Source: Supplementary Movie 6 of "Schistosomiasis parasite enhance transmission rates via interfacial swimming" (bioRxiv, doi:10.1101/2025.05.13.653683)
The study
The authors film cercariae, the free-swimming larvae of Schistosoma that leave infected snails and infect humans through the skin, and combine imaging in the laboratory and in Senegal with physical models to ask how they move through water and find a host.

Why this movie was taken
It is part of the basic description of swimming at the air-water interface. Live cercariae (laboratory stock Schistosoma mansoni, shed from Biomphalaria glabrata snails) are filmed from above, with the camera imaging the water surface. There is no fluorescent marker; objects appear bright on a dark background. The view is a single panel with a round outline, after an opening title card. Not every bright speck is necessarily a cercaria. Playback is labelled 10x real speed; no clock is visible in the frames supplied, and total real duration is not stated. Scale bar 1.25 cm.

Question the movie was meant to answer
How do cercariae at the water surface move when seen from above, and what paths do they follow?

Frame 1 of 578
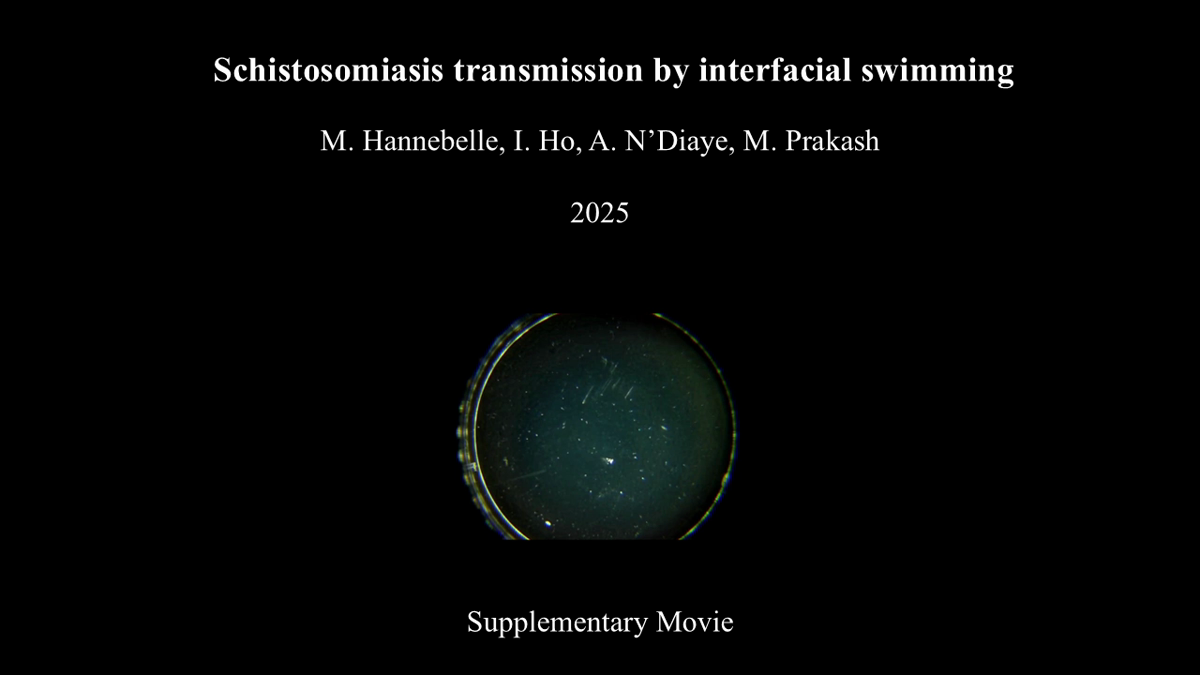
The system is a population of *Schistosoma mansoni* cercariae, the non-feeding larvae that leave the snail and have roughly a day or so, on finite glycogen stores, to reach human skin. Each larva, about half a millimetre long, has a muscular head that carries the suckers and penetration glands and becomes the parasite inside the host, plus a disposable tail ending in a fork. From other work, tail muscles bend the tail from side to side, and the stiff fork helps turn that beat into thrust. In open water, larvae often swim tail-first in bursts and sink between them, being denser than water. At the surface, capillary forces could hold a larva up and confine its travel to a plane, probably sparing it the cost of repeated climbing; viewing from above tests which paths it then follows.

For now there is only a title card with a small still of the round dish. Many scattered bright points, plausibly larvae scattering light, lie across the water without one dominant cluster, alongside a few short streaks and larger bright spots that may be debris or reflections. At this scale head, tail and fork cannot be resolved, and a single still cannot show which points are swimming, drifting or resting.

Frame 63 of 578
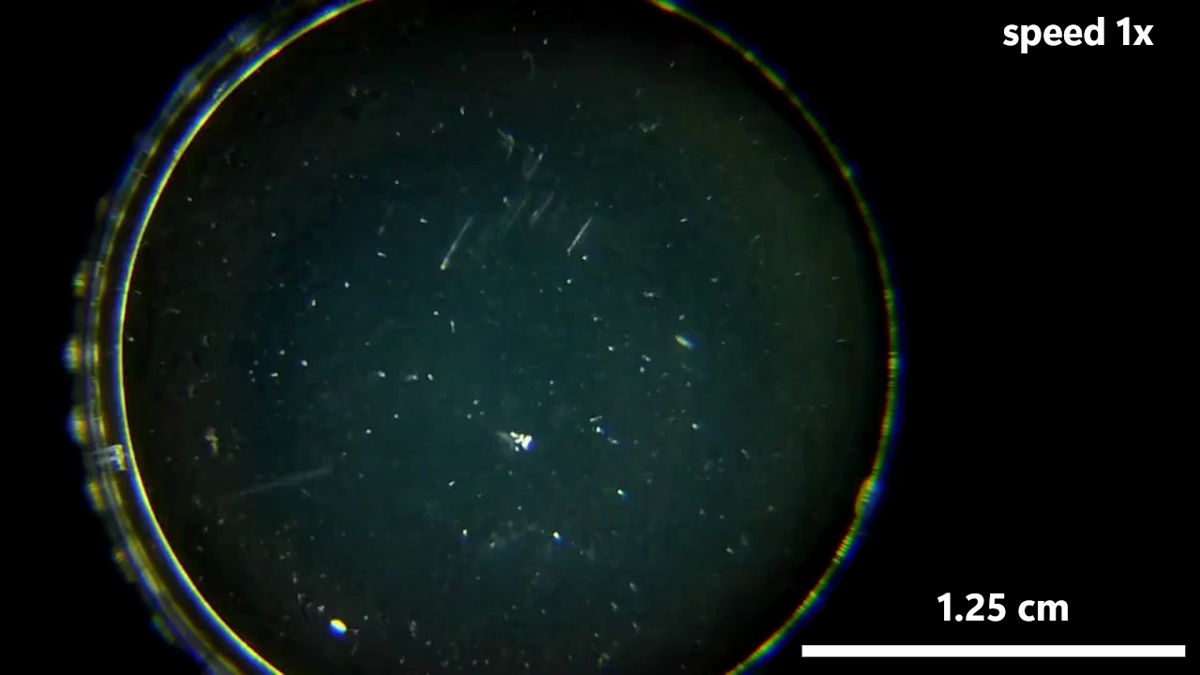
Small bright bodies, some of them presumably cercariae, are scattered over the dish, here about 2.5 cm across, with no dense raft and no obvious build-up along the wall. Passive floating particles often drift together or toward a wall through capillary attraction, so this spacing could mean that swimming keeps larvae apart, or simply that they are recently placed or below the surface; one frame cannot decide. Many specks are about 0.2 mm long and slightly elongated, roughly the size of a cercarial head, so the thin tail and fork probably scatter too little light to show; rounder specks may just as well be debris.

The change since the title card is only the switch to the full view, so no swimming can be read from it yet. The long streaks, over 1 mm, exceed a whole cercaria and sit where they did in the title still, so they are probably not larvae. This segment is labelled 1x, so displacements seen here should reflect real swimming speed.

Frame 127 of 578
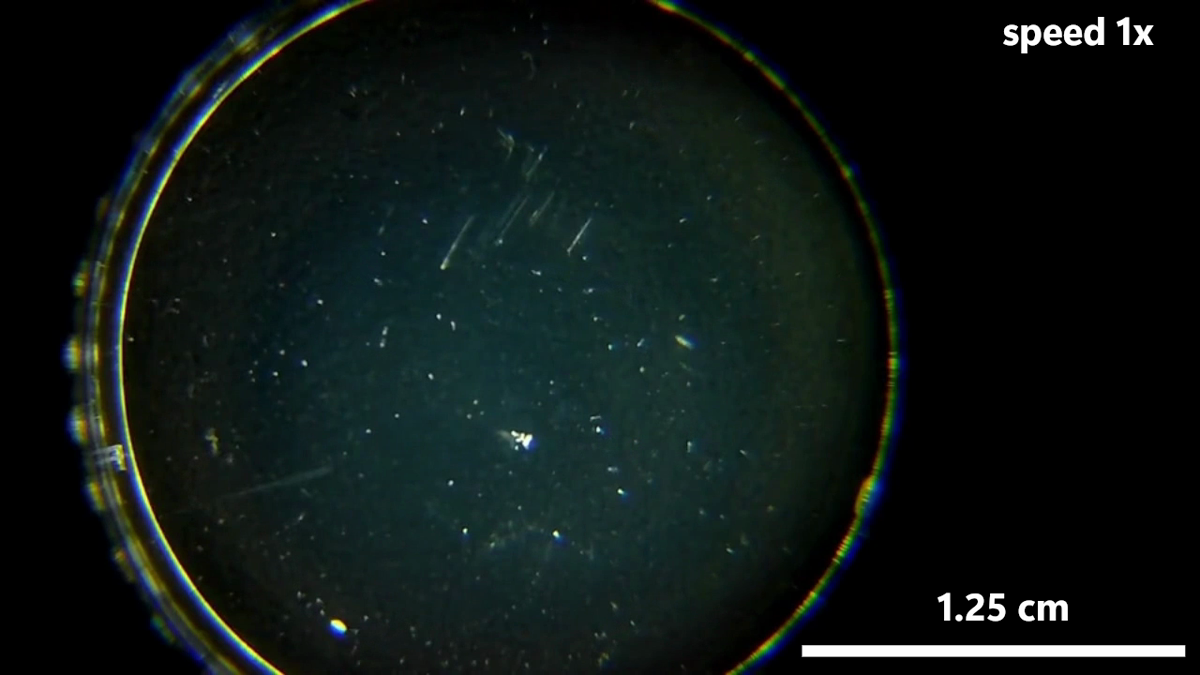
Some cercariae now show themselves as active swimmers, travelling on curved, independent paths while neighbouring bodies stay put. A few millimetres from the central clump one larva already turns through more than half a circle of about 0.5 mm radius, anticlockwise as displayed. Left of the clump, two bodies move toward the dish wall and then turn clockwise one after the other onto nearly the same new heading, each ending roughly 1.4 mm from its start. Another, higher up, barely moves at first, then arcs about 1 mm, also clockwise. Different headings and opposite turns beside motionless specks argue against bulk flow and favour propulsion by each larva's own tail beat. If playback is near 30 frames per second, the swimmers make about 0.7-1 mm/s. A slight left-right imbalance in the beat could bend such paths, but the tails are not resolved.

The pair closes from about 1 mm to 0.5 mm apart, so swimming does not simply maintain spacing; converging paths or capillary attraction could explain this. The motionless specks may be resting larvae or debris, and the long streaks stay fixed, supporting their exclusion.

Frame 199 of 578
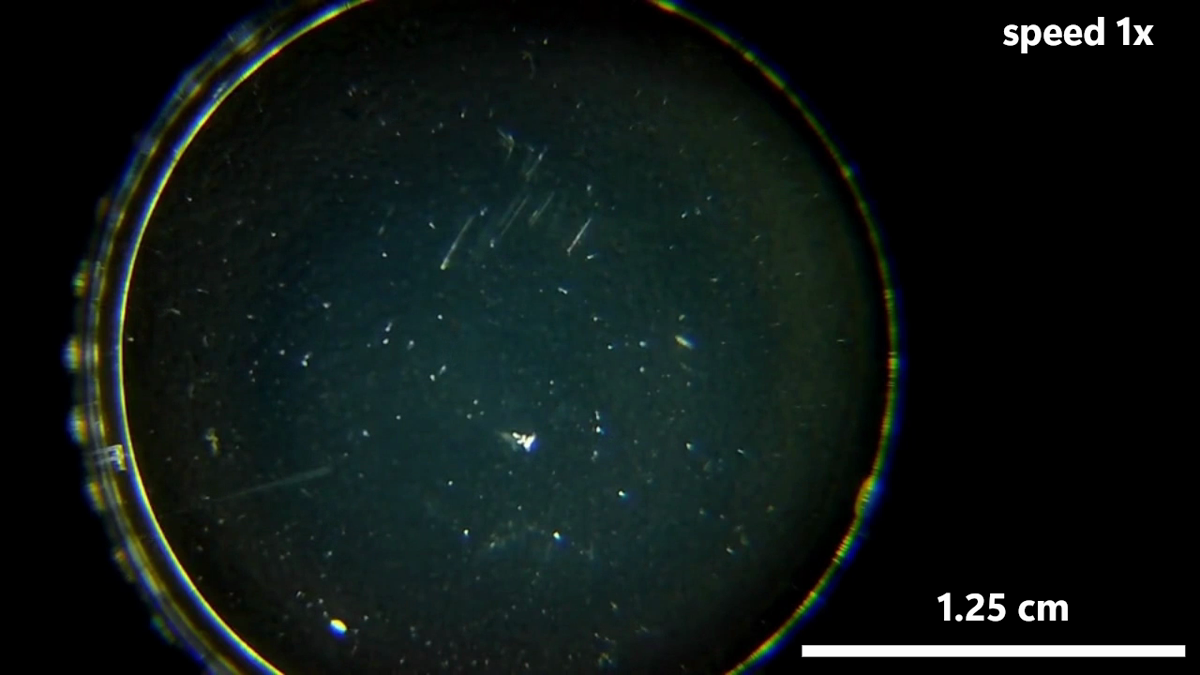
Individual cercariae switch between near-rest and swimming, each on its own schedule, and one now closes a full circle. A few millimetres from the central clump, the larva that had begun to circle keeps turning anticlockwise at about 0.9 mm/s (if playback is near 30 frames per second), passing its starting point on a loop of about 0.5 mm radius. Below and left of the clump, another larva bends clockwise through half a circle, and a third, near the wall, sweeps anticlockwise. Opposite senses among fixed specks argue against a shared swirl. A turn held this long probably reflects a persistent asymmetry in each larva's beat or posture rather than random reorientation.

Other larvae only start or bend. One, about 0.5 mm from a motionless neighbour, barely moves at first, then gathers speed over roughly 1.5 mm and ends about 0.3 mm from another still body. A second covers about 2.3 mm on a bending course; both reach about 1 mm/s. The delayed start suggests the tail beat was switched on or its thrust changed direction, although no beat is resolved. Its departure shows that any capillary attraction to its neighbour was too weak to hold it, and the body it approaches hardly shifts.

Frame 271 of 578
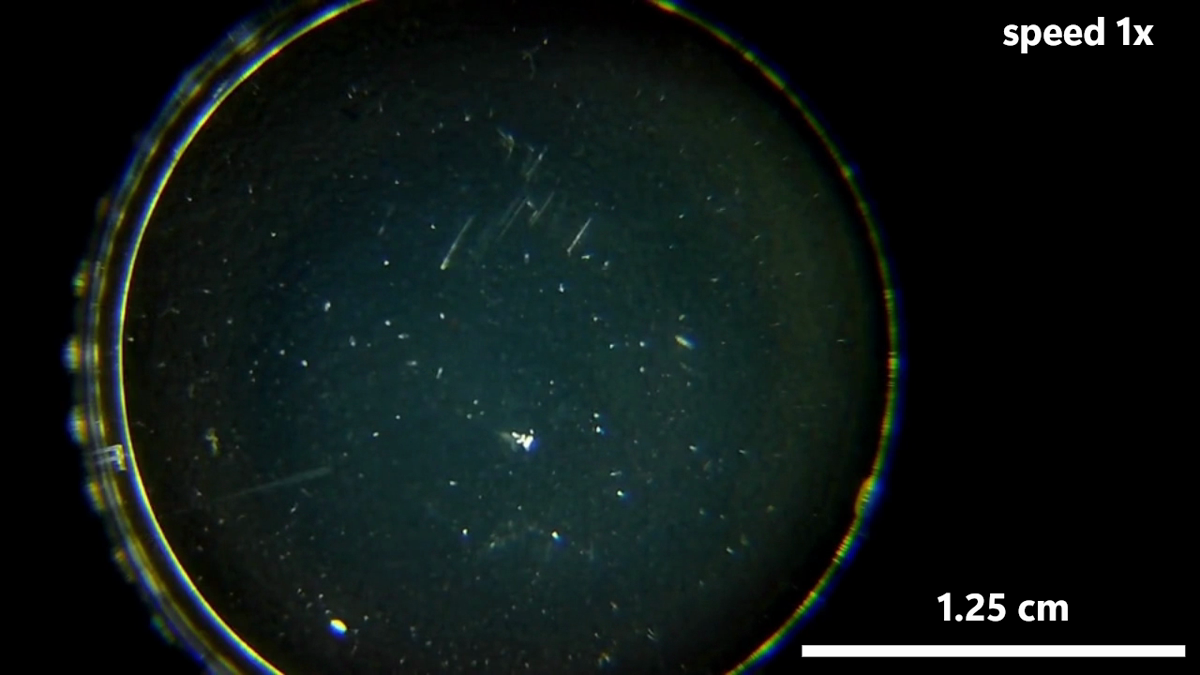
Cercariae keep alternating rest with propulsion, and sustained turning now shows in several at once. Below and left of the central clump, one larva closes a clockwise circle of about 0.8 mm radius, returning to within about 0.4 mm of where it was some 4.8 s earlier (if playback is near 30 frames per second). The larva left of the clump swings clockwise through a smooth U of 0.8-0.9 mm radius, covering about 2.5 mm at nearly constant speed (about 1 mm/s). The anticlockwise circler nearer the clump continues for the first half of the interval, then stops dead. Such steady curvature fits a persistent asymmetry in tail beat or body posture better than random reorientation, although the tail remains unresolved.

Close encounters can be brief. The larva previously seen nearing a still body appears to join it in a V shape, then one body moves about 1 mm away while the other stays, so any capillary attraction or adhesion was escapable. Closer to the wall, another swimmer leaves one stationary body and ends beside a second; contact cannot be confirmed. Late on, one of two closely spaced resting bodies abruptly moves about 0.5 mm sideways, indicating that at least some motionless specks are resting larvae, not debris.

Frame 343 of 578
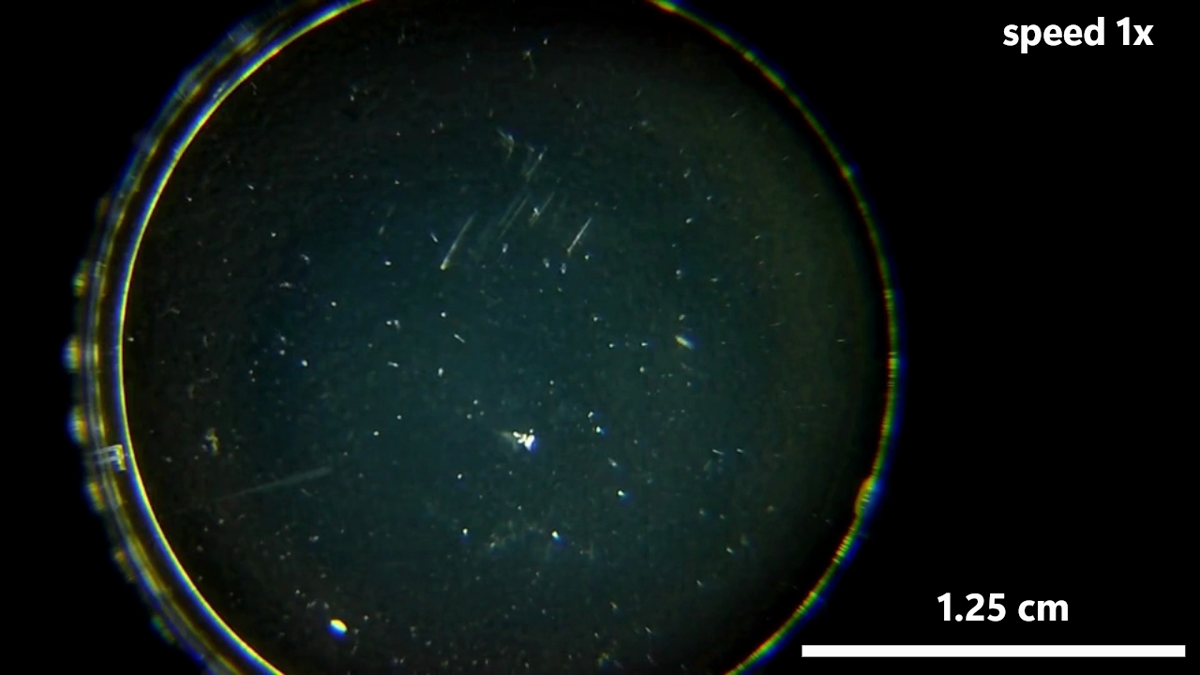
Cercariae now show both ends of the swim-rest cycle, and not every run curves. One larva crosses about 1.8 mm almost straight at a steady rate (about 1 mm/s if playback is near 30 frames per second), then slows, stops and lies oblique to its track. A neighbour heading the opposite way travels about 0.6 mm and stops sooner. Neither coasts: at this size water drag halts a body almost at once, so stopping probably marks the end of effective tail beating, though no beat is resolved.

The larva that swung through the U keeps turning the same way and at the same speed, over an arch of about 2.5 mm that carries it past a resting body and most of the way round a circle. Below and left of the clump, the other clockwise circler begins a second loop after a short pause. Turning bias thus persists within a larva, even across a rest, but differs in strength between larvae.

Toward the streaks, a resting body is apparently joined by a swimmer in a V; both then shift about 0.6 mm, side by side and about 0.5 mm apart. Contact might have triggered swimming, but towing by the swimmer's flow or capillary forces, or coincidence, could also explain it.

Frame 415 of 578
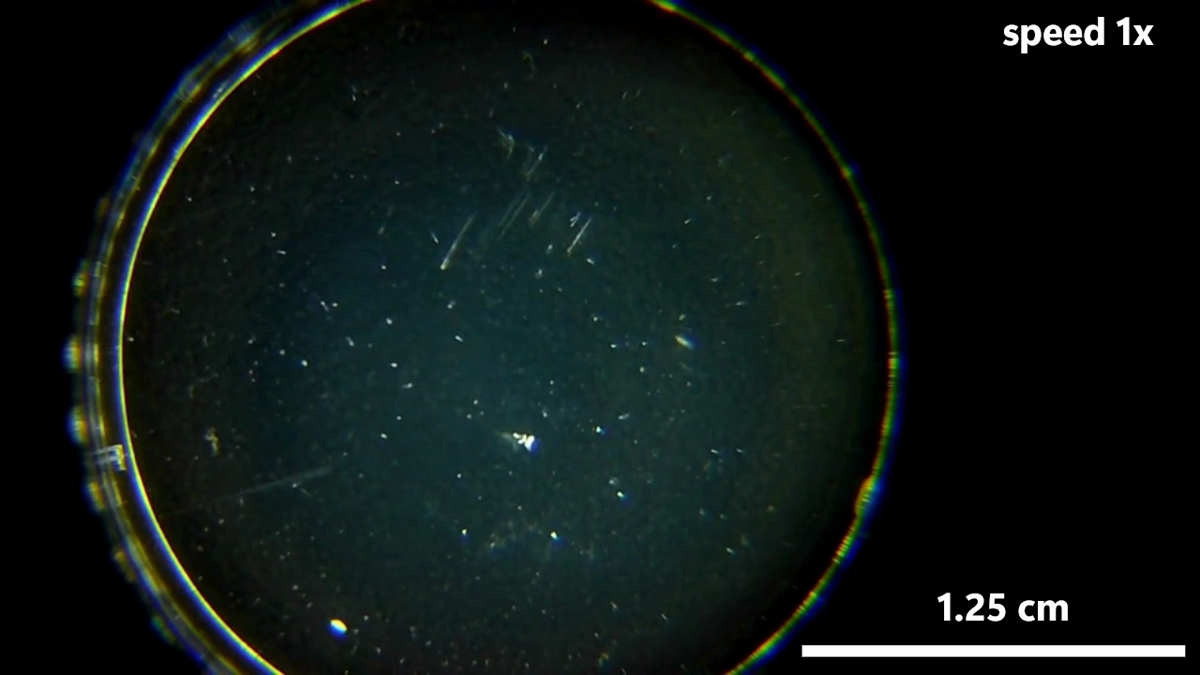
Cercariae can swim in closed circles, each keeping its own sense of turning. The larva left of the clump, which had just arched up to a resting body, passes by it and swings on through another 2.5 mm, returning to within about 0.1 mm of where it was 4.8 s earlier (if playback is near 30 frames per second). Its clockwise circle has a radius near 0.8 mm and is swum steadily at about 1 mm/s. Closer to the wall a second larva turns clockwise through two-thirds of a tighter loop of about 0.5 mm radius, while beside the clump another has restarted and circles anticlockwise, as it did before its rest. A lasting asymmetry within each larva's beat or posture is the likely cause. In mouse sperm, cells that do not roll about their long axis turn an asymmetric beat into circles, while rolling straightens the path (PMC4354980); cercariae held at a surface might likewise be prevented from rolling.

Left of the clump, another larva creeps at first, then speeds up over about 1.1 mm. Nearer the wall, one travels about 1.4 mm, stops midway and holds its place, showing no strong background drift there. By the streaks, larvae mix and two end in a close V; contact, capillary attraction or chance could have joined them.

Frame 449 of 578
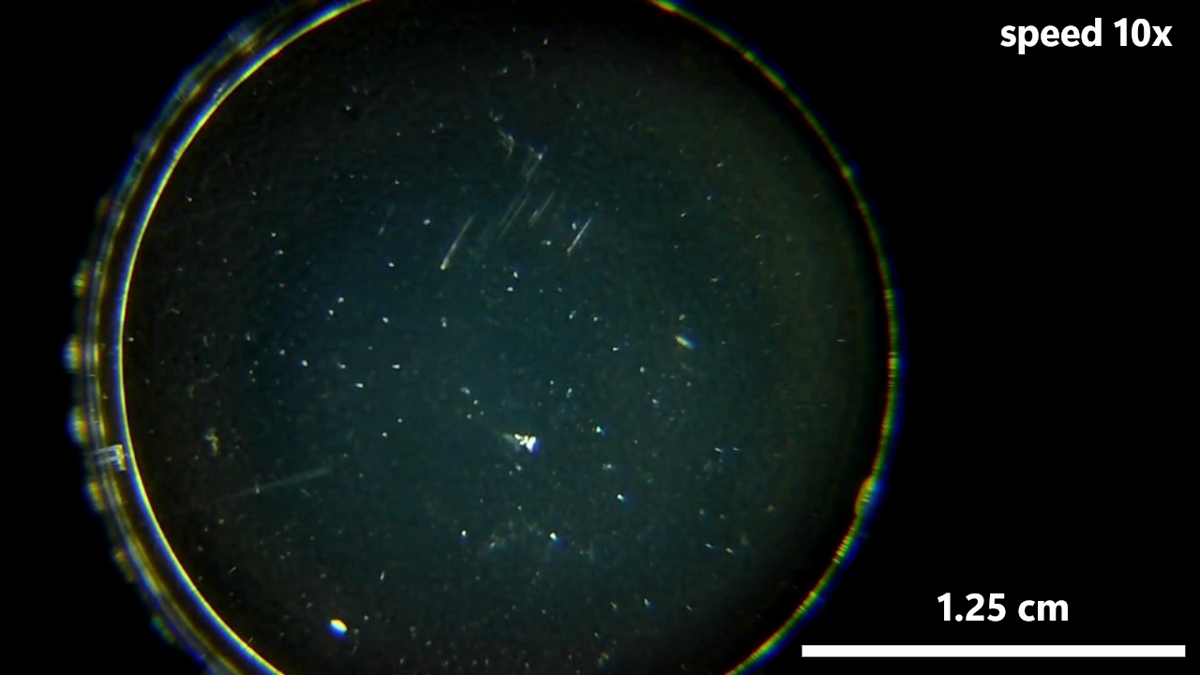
The cercariae have not become more vigorous: playback switches from 1x to 10x partway through, so the later, larger rearrangements are several seconds of ordinary swimming compressed together. If playback is near 30 frames per second, the stretch since the switch covers roughly 4 s, enough for a larva at 1 mm/s to cross several millimetres.

The faster view makes circling plain. A few millimetres from the clump, the anticlockwise larva completes about one and a quarter turns of 0.5 mm radius at near 0.9 mm/s, and left of the clump the larger clockwise circler carries on round. Each keeps the sense it had before, which points to a lasting asymmetry in the animal itself. Several bodies left of the clump stay within about 0.2 mm of their positions, so they are long-resting larvae or debris, and the surface carries little general drift. Two larvae converge below the streaks and end about 0.5 mm apart.

The close V beside the streaks persists through the 1x portion, then breaks up: one body swims off on an arc of about 2 mm and the other stays near the site. Contact or capillary attraction was therefore transient here, probably overcome by tail thrust.

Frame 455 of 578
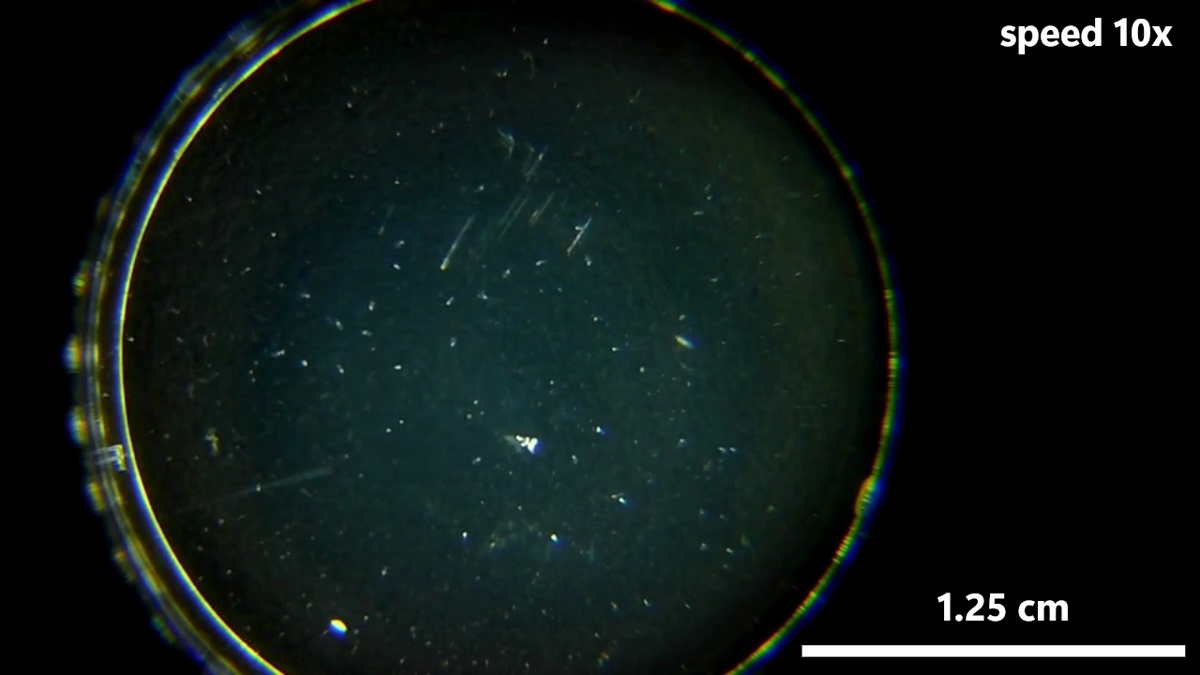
Swimming starts and stops larva by larva, and over roughly 2 s (if playback is near 30 frames per second) the cercariae show run, stop and restart together. Just above the central clump, one larva swims steadily for about 1.6 mm on a gently bending course toward the streaks, near 0.8 mm/s. Ahead of it, another covers about 0.7 mm, then halts midway through the interval and holds position. To their left, two bodies stay nearly still for about the first half, then set off and travel roughly 0.6–0.8 mm, one of them turning as it goes.

Near neighbours do not move with them, so a current is an unlikely cause; tail beating probably switches on and off within each larva, although the tails are unresolved. The two late starters were therefore probably resting cercariae, not debris. Their similar onset could reflect a shared stimulus, but two starts may easily coincide by chance. Resting at the surface probably saves glycogen without losing height.

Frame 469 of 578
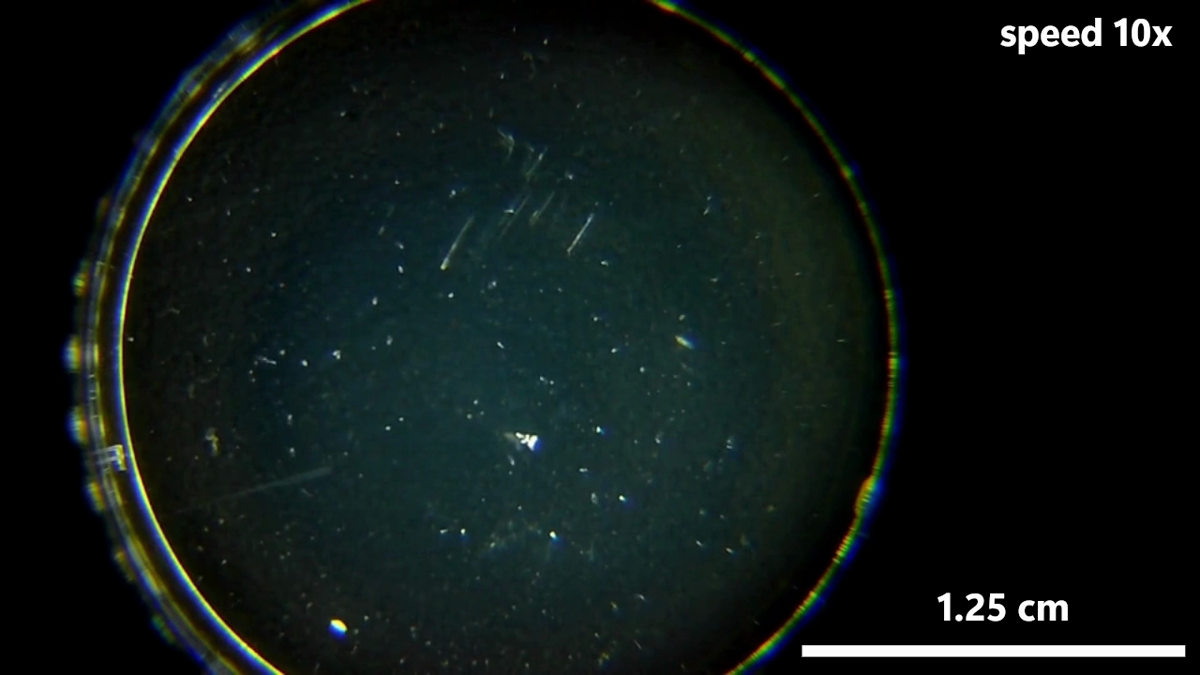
Individual cercariae now complete whole circles, and neighbouring larvae turn in opposite senses. Beside the central clump, on the side away from the streaks, one larva sweeps anticlockwise through about three-quarters of a loop of 0.8-0.9 mm radius, covering about 4 mm in some 4.7 s (near 0.9 mm/s, if playback is near 30 frames per second). Toward the left wall another closes a full clockwise circle of similar radius at about 1 mm/s and ends only 0.5 mm from its start. On the other side of the clump a third goes round clockwise about one and a third times, on a radius near 0.4 mm at about 0.7 mm/s. Between the last two, another larva curves clockwise for about 2.6 mm and ends against a body that had itself just stopped. Opposite turns within a few millimetres, and different radii, rule out a shared swirl as the main cause and suggest that each larva's tail beat or posture has its own asymmetry.

Between the clump and streaks, two larvae apparently converge and travel briefly as a V; one then stops while the other continues at about 1 mm/s. Capillary or hydrodynamic attraction might draw such pairs together, but swimming again separates them. Crossing could have swapped their identities.

